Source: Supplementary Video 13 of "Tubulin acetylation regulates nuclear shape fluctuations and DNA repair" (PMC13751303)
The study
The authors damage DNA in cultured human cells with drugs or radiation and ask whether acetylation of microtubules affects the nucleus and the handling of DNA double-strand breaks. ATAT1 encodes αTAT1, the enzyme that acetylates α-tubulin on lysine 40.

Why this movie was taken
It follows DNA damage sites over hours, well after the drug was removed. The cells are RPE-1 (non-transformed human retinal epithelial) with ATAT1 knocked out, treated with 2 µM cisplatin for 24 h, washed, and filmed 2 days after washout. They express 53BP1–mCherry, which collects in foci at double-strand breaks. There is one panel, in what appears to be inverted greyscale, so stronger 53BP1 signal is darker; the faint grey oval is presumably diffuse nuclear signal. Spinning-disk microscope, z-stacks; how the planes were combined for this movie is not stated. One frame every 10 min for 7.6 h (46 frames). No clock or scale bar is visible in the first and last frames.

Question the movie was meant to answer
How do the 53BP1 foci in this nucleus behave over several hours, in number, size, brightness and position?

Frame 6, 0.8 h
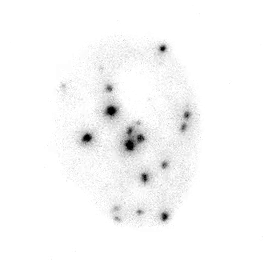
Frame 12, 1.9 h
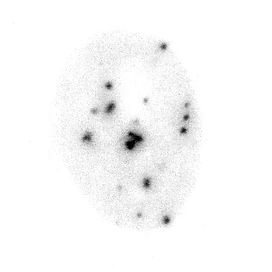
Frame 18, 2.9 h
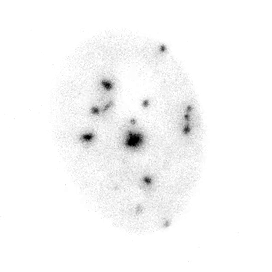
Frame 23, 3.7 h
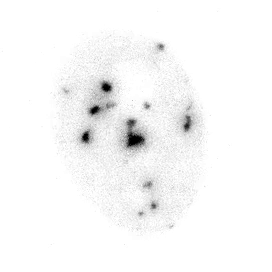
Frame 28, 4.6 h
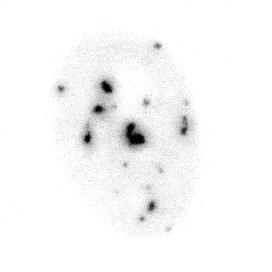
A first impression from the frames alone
53BP1 appears to pass along a chromatin strand from a large focus to its satellite. Frames show: a weak satellite appears near 1.5 h beside the second-largest focus. The large focus then thins into a strand reaching it (2.0-2.5 h). The satellite becomes the intense end (2.9-3.7 h) while the original end shrinks to a remnant that is nearly gone by about 4.6 h. As the remnant disappears, the strengthened focus shifts back toward the original site (compare 3.7 and 4.7 h), as if the strand were reeling in. Inference: one damaged chromatin domain may unfold into an extended fibre and recondense at its other end, so apparent loss of one focus and gain of another would be a single event. Loss at one lesion with independent activation at a neighbour also fits.

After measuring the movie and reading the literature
A DNA-damage spot fades as its neighbour brightens
In one filmed human cell nucleus, a bright DNA-damage spot faded into a thin strand while a small spot at the strand's other end became the bright one; whether DNA or protein actually passed along the strand is untested, and the total brightness did not stay constant as a simple transfer would predict.

The main test of transfer came out against it. In the named event the summed signal falls 30-45% by frame 16, then exceeds its start, and the two ends do not exchange signal frame by frame (r=+0.19). Early saturation makes the fall a lower bound. Following protein or chromatin along the strand, and checking depth, cannot be done with this file.

The sequence itself is real. At frame 10 a weak satellite appears about 15 px from a large 53BP1 focus, on the side away from the presumed nucleolus. By frame 16 the large focus falls from a peak of 237 to 112; the satellite rises from 79 to 129 and reaches 244 by frame 22. The faintest point between them rises from about 40 to about 100, and the object lengthens while its short-axis spread narrows from about 3.2 to 2.2 px, which argues against plain defocus. The remnant is nearly gone by frame 30. The bright end returns only in part: about 2-3 px net by frame 29 and 6-8 px by frame 38.

How general is it? In this one nucleus, 1 of 7 strongly fading foci was replaced through a measured bridge. One more, the lower focus, lost about 90% of its signal as a new focus 18-25 px away gained a similar amount. Its sum varied by 16-29% depending on threshold, but no bridge was measured, and several unrelated region pairs sum as steadily in their best window. A third focus briefly stretched and recompacted. The remaining fading foci have no identified partner.

Two measurements favour ordinary causes. A separate focus dims and recovers with the named system (r=0.82) without handing anything over, although the focus just above does not. Nuclear area also rises and falls, and some peripheral foci follow it closely (rho -0.86 and +0.90), though the system itself does so weakly (-0.27). Depth change therefore probably contributes.

My best explanation, about 40%, is one damaged region stretching and regaining 53BP1 mostly at its far end. Independent regulation of neighbouring lesions (30%) and depth change (20%) remain serious rivals. That the strand is chromatin, and why it formed, is inference.

The paper's text and legend use this video only for clustering and coalescence; the Fig. 6d panels were not available. Other movies could not test it. Shape-changing foci and rare fission are already known, so what remains new is one slow, strand-linked replacement in one nucleus.

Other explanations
1. Neighbouring lesions in one damaged region regulated independently, one losing and the other gaining 53BP1: about 30%. For: sum not conserved; halves not anti-correlated; most fading foci have no identified partner. Against: the bridge, narrower than the original focus, and the later partial return.
2. Depth change (tilt, flattening or drift relative to the sampled planes) as main cause: about 20%, and likely a contributor anyway. For: thresholded nuclear area 17.2k px (f1), 22.9k (f19), 19.7k (f40); over f1-34 the bottom-right focus follows area at rho -0.86 and the right group at +0.90; the left focus dips together with the system. Against: the system follows area only weakly (rho -0.27), the focus just above does not dip, the strand is narrow. Plane combination is unstated, so not excluded.
3. Liquid-like fission or redistribution of a 53BP1 condensate, no chromatin unfolding: about 10%. For: 53BP1 fission is reported. Against: an extended strand persisting over an hour is not obvious droplet relaxation.
Bleaching, splicing and display changes are unlikely as causes: nucleoplasm median stable at 18-21, no jump in frame differences, total foci signal rises. Display gamma is unknown, so all intensities are relative.

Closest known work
Nearest paper opened: PMC12461648. Live RPE-1 cells with 53BP1-EGFP; amorphous foci are loose, mobile and change shape, with subcompartments; it cites 'frequent fusion and rare fission events' from earlier work. Same: shape change, several parts within a focus, fission as a known event. Differs: mainly minutes-long super-resolution FRAP, plus longer lattice light-sheet movies after a replication block; the passages I read describe no handoff along a strand. What is left as new: one slow bridge-linked replacement of a focus by its neighbour in one nucleus.
PMC7555951 (opened): 53BP1-GFP foci tracked about 17 h; its code detects splitting and merging. No strand described in the passages read.
PMC10280147 (opened): 53BP1 foci, phase separation and senescence; passages read do not cover handoff.
PMC6694294, Kilic et al. 2019 (tried at a check, not in the open collection): reported fusion and rare fission, known here only through citing papers; possibly the closest, unchecked.
PMC5855741, PMC3961414, PMC5472794: search results only, not opened.

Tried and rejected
Signal conservation in the named event: failed under thresholded and local-background measures. Exchange between halves: absent, r=+0.19. Constant sum as proof in the second event: rejected, because 26 ordered region pairs, many distant, met the same loss-and-gain rule and 3 others had a CV as low. Depth change as sole cause: mixed evidence, neither accepted nor excluded. Bridge strength in the second event was not measured. Micrometre scale not recoverable. Noise is correlated at lag 1 (0.53), as from resampling or compression, so fine strand width is approximate.

